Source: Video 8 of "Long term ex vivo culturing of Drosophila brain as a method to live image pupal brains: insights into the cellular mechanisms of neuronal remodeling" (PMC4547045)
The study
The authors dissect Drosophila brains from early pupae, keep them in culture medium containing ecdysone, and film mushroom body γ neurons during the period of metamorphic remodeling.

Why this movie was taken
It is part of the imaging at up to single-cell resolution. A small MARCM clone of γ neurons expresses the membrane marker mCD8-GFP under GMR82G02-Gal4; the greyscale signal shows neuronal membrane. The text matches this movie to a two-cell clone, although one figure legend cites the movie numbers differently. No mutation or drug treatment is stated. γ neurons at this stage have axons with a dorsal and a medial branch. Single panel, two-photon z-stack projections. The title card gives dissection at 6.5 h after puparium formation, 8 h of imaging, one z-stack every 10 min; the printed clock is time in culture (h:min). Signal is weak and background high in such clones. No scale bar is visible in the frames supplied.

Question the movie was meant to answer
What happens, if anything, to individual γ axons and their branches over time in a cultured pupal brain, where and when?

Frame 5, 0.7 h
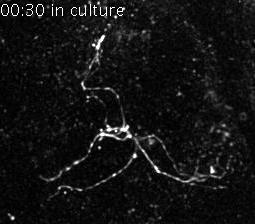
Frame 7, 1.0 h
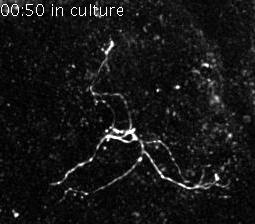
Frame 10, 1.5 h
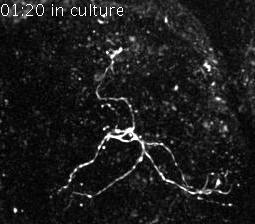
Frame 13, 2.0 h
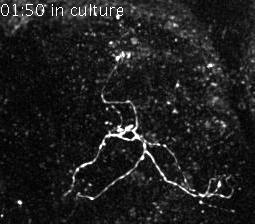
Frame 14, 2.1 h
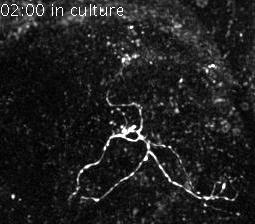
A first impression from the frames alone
Neurite compartments fail in sequence over about six hours. Seen: the twig field is nearly gone by 03:30. The outer dorsal thread is untraceable from about 03:10, the crosswise dorsal stretch becomes a row of beads by 04:40, and the arched branch is interrupted at 07:00-07:10. The shaft near the junction stays labelled. Known: γ dendrites and both axon branches prune in vivo while the peduncle axon is spared. Inference: within one or two cells the fate may be set compartment by compartment rather than by one cell-wide trigger. Changing tissue depth could mimic some of the order, and branch identities are probable only.

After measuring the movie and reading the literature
Fly axon parts fade in a staggered order
In one cultured fly pupal brain, different parts of two nerve cells' axons disappear from view at different times over eight hours, as the source paper already reports, but the order is not simply one branch after the other, and the brain turns during filming.

Not tested, and needed: raw image stacks, further two-cell clones, and knowing which branch belongs to which cell. What follows is one movie of one brain.

The movie follows two γ neurons of the fly mushroom body for eight hours, when they should lose their larval axon branches. The first reader saw parts fail in order and proposed that each compartment's fate is set separately.

The staggered loss is there. I traced six neurite stretches through all frames against background paths and repeated the tracing eight times with shifted landmarks. The outer dorsal thread fades first in 8 of 8 tracings, at about 01:45. The twigs at lower right fall from 184 strong pixels to 39 by 03:00. The thin right branch follows at 03:30-04:20. The left arch, other left line and right shaft fade between 06:50 and 07:40.

One listed step did not hold. The crosswise dorsal stretch visibly becomes beads, but its time ranges from 04:40 to 07:50 with the tracing, and it never falls before the thin medial branch (0 of 8). The order is therefore not dorsal first, medial second for every part.

Several names change. Figure 6B shows this movie and labels the right side as medial lobe. The twigs are medial axon endings, not dendrites, and the shaft is a medial axon. By comparison with Fig. 6A and Movies 3 and 4, the left arch is a peduncle axon, which normally survives.

The brain also turns. The dorsal corner's height above the junction shrinks from 57 to 25 pixels while the right side lengthens. Early pruning remains the likeliest cause, because beads with gaps form and both peduncle axons stay largely continuous to 06:00. The blocked-receptor control, Movie 4, ends with its dorsal stalk at 0.92 against 0.30 in wild-type Movie 3, but the two hardly differ at about 04:40 (0.66 and 0.62), so it supports the late part of pruning best.

The late fading hits parts that should survive and parts that should not. A depth shift is a fair guess, but brain-edge brightness does not fall, so real damage stays open.

The paper already reports asynchronous dorsal and medial fragmentation from this movie. PMC3897647 reports early dorsal-tip fragmentation with a spared peduncle in fixed brains. What remains is a timing detail: endings and thin parts of both lobes fade before thick stems, which a detection limit could also give. Separate local triggers and one trigger with local delays would look the same here. The finding is ordinary and mostly published.

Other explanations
- Rotation or depth drift makes the early order (about 15%). For: dorsal corner height more than halves. Against: beads with gaps; terminals on the right fade while that side lengthens in projection.
- Detection limit or bleaching of thin neurites (about 10% as main early cause). For: outer thread, inner branch, terminals and thin medial branch go first, thick stems last. Against: the dorsal tip is among the brightest parts at 00:00.
- Culture or light damage (small early; part of the 35% for the late loss). For: peduncle axons, spared in vivo, lose signal. Against: EcR-DN lobes remain to 11:45 in another brain. No unpruned control in this brain.
- Genuine peduncle pruning (about 10%, within the 35%). Against: proximal axons stay in Fig. 4 and in PMC3897647.
- One trigger with branch-dependent delays versus independent local triggers: cannot tell; not tested.

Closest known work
Nearest: PMC4547045 (source, opened): same movie, same asynchrony, beading then nicks. Differs: no time per branch, medial terminals and 07:00 gap not described.
PMC3897647 (opened, passages): at 6 h APF γ axons are largely fragmented at the dorsal tip with few fragments in the peduncle. Fixed tissue, no order of single branches.
PMC7988174 (opened, passages): the secreted signal Orion peaks near an astrocyte at the tip of the vertical γ lobe. A possible local cue; no live order.
PMC6234026 (abstract only, not opened): asynchronous dismantling of single motor units in an ALS mouse.
Left as new: only a timing detail in one brain, early fading of medial terminals and a crosswise dorsal stretch outlasting the thin medial branch.

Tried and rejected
- Twigs as dendrites: rejected, Fig. 6B labels that side M.
- My first reading that dorsal branches as a whole go before medial ones: narrowed after jittered retracing (crosswise before thin medial in 0 of 8).
- My first reading that whole-field dimming explains the late loss: weakened, brain-edge signal stays level.
- Planar correction of movement: affine residual 3.7 px at 01:00, 13.4 px at 04:00.
- Twig null box: overlaps other axons early (null maximum 222 at frame 2).
- Crosswise coverage from frame 30 is inflated where the tracer can enter the bright neck.
- Movie 3 medial ROI contains another labelled body (medial rises to 1.32 of normalised start at 03:50, ends 0.67). Movie 4 drops in frame 8, possibly movement out of fixed boxes. Movie 7 mask counts depend on display scaling and part of the medial field leaves the frame.

